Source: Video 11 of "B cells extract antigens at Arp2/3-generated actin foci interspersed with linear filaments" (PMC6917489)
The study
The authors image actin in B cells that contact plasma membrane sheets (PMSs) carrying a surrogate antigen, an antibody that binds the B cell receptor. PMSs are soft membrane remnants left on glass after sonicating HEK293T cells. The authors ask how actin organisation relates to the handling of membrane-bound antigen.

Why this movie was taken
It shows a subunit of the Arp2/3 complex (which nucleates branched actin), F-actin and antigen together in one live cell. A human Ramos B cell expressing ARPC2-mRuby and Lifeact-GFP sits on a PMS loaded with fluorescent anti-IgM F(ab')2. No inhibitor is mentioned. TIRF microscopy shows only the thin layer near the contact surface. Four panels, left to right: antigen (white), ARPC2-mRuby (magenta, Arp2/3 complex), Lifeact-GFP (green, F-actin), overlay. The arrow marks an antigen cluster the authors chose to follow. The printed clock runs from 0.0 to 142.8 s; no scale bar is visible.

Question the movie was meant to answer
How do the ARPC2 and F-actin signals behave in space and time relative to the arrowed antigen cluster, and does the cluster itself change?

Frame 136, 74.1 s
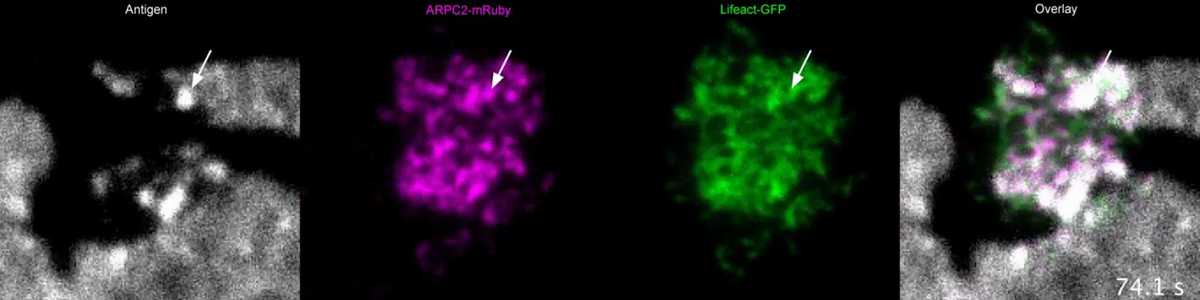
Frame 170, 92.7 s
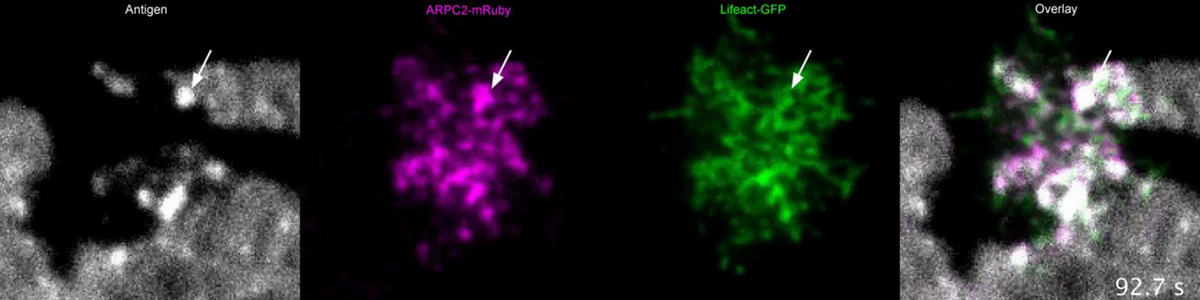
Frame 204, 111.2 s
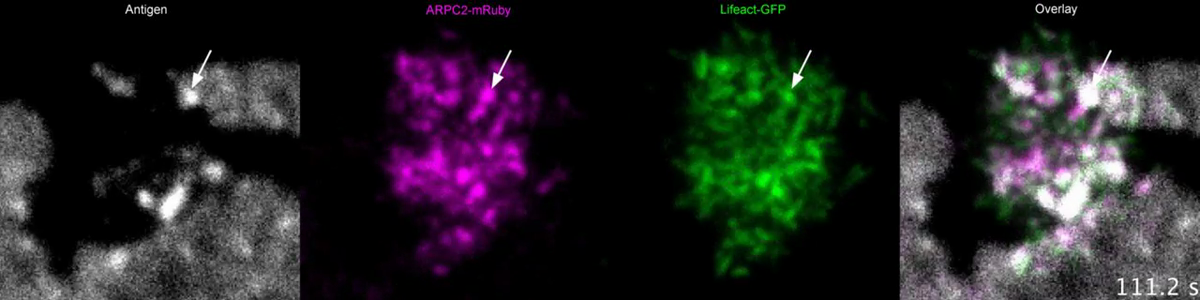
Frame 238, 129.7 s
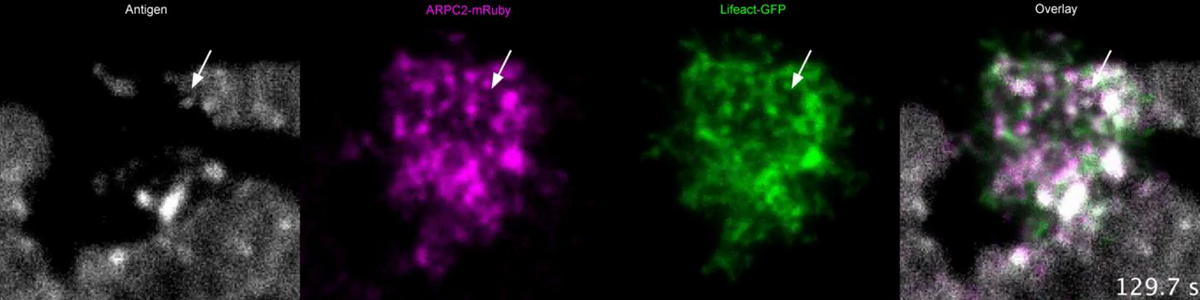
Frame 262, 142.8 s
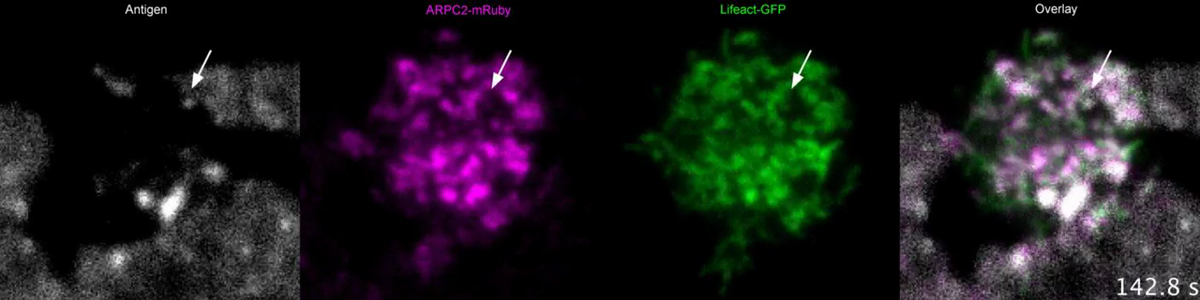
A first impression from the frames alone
Antigen slides and is drawn into a streak before it disappears, with an actin handover between two foci. Seen: the cluster moves from about 107 s, stretches and fades from about 117 s, and is nearly gone by 133 s. The original ARPC2 focus loosens while a new one builds where the streak ends. Dimming of the sheet and of retained clusters is much smaller. Inference: lateral shear may break the cluster into pieces that can be removed, rather than one vertical pinch. TIRF cannot show uptake, so lifting of the membrane remains possible.

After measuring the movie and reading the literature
One antigen clump is dragged sideways before it fades
In one B cell, a clump of antigen slid sideways from one branched-actin spot towards another, stretched, split and lost most of its signal, leaving a dim piece behind; whether the sliding helps removal is untested, and other fading clumps in the same cell did not slide first.

The test that the broader claim needs came out against it. If clusters are sheared before removal, other fading clusters should slide first. In this cell I could confirm two other dimming sites, and neither moved (1.0 px each), although black clipping makes them weak evidence. My automatic census also failed to score the arrowed event itself as lost and moved, so it cannot give a rate. Depth, uptake and perturbation tests cannot be run from these files.

What is seen is one event. The cell gathers antigen into a bright clump at the sheet edge beneath a strong Arp2/3 spot. From about 107 s its peak moves 20-25 display pixels towards the sheet, in small steps over 25 s. It elongates to an axis ratio of 1.9-2.6 near 119-123 s and splits in two. Its excess signal falls 86% while the sheet falls 26%. That figure is helped by thresholding; a box that includes the sheet loses about three quarters of what had accumulated, then regains 14-17% of the loss by the end. A small piece stays near the old site. So the clump is mostly, not wholly, lost. Little of it appears in the neighbouring sheet, and neighbouring bright clusters stay in place.

The actin exchange is also seen. The first ARPC2 focus fades while a second, already faintly present before the slide and fixed in place, grows where the streak ends. ARPC2 under the antigen is in the top 2% of the cell, dips in transit, then returns to the top 3%. Random paths seldom match (0.3% for the mean, 3.6% for the end given the start), but the path was picked afterwards and a focus had stood there earlier. That the second focus acts on the antigen is untested.

In Video 12, part of a cluster near the arrow also moves in steps and leaves a piece behind, but it is still bright at the end. So the full sequence repeats in 0 of 3 other movies, and movement with splitting in 1 of 3. TIRF cannot separate uptake from lifting.

I found no description of this slide in the paper, which says only that ARPC2 is with antigen at extraction, and none of the figures viewed shows it. The paper does report lateral pulling and proposes dislodging before endocytosis; shear in antigen capture is discussed later by others. This is therefore one example of a mechanism already proposed. The useful next step is a census of lost clusters in raw, unsaturated data with a membrane dye and depth information.

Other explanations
1. Lifting or tenting of PMS or cluster out of the evanescent field, without breakage: about 0.22. For: TIRF cannot tell; the paper shows a cluster lifted off the PMS (Fig 1L-N); the late partial recovery of signal would fit. Against: peak travels 20-25 px and separate pieces remain.
2. Lateral dispersal back into the sheet: about 0.1. For: the streak ends on the sheet edge, its end strip gains 15%, and the box recovers slightly. Against: most signal is not conserved locally; very wide dilution is not excluded.
3. Fixed blobs fading at different rates, saturation or bleaching: about 0.05. Against: continuous diagonal and stepwise peak, steady neighbours.
4. Chance proximity of the second focus (handover claim only): about 0.4. For: foci turn over constantly, a focus stood there earlier, post hoc path. Against: 3.6% conditional null.

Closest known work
Nearest: PMC6917489 (source, opened in part). Same movie; reports lateral membrane pulling and fibre-associated antigen movement, and proposes dislodging before endocytosis. Left as new: only the description of one cluster's slide, split and loss with ARPC2 high at both ends.
PMC12107191 (2025, opened, passages): closest for shear; says shear from actin flow helps extract low-mobility antigen. Differs: DNA tension sensors on bilayers; no cluster-splitting sequence in the passages read.
PMC6599028 (2019, opened, passages): myosin II tangential forces at the periphery, actin protrusions at the centre extracting antigen. Differs: gels and beads.
PMC10715734 (opened, passages): centripetal Arp2/3 foci in contraction. PMC12936205 (opened, passages): actin waves move T cell receptor clusters outward. PMC8236648 (opened, passages): most GC B cell receptor clusters barely move.
PMC6591008, PMC11441497: abstract openings only.

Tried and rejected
Drift: rejected, neighbours steady. Bleaching: rejected for the arrowed cluster. Single travelling actin focus: rejected, since the second focus is already in place before antigen arrives, although the kymograph alone suggests one diagonal. Lost-cluster census: attempted twice. The first fails its positive control; the second passes for movement only, and neither supports 'move first' as a general rule. Membrane-dye tracking is biased. My first report called the cluster nearly gone and used 'naive-type B cells'; narrowed to one Ramos cell, with a residual piece and a late partial rise of signal. No pixel size found, so no speeds in micrometres.

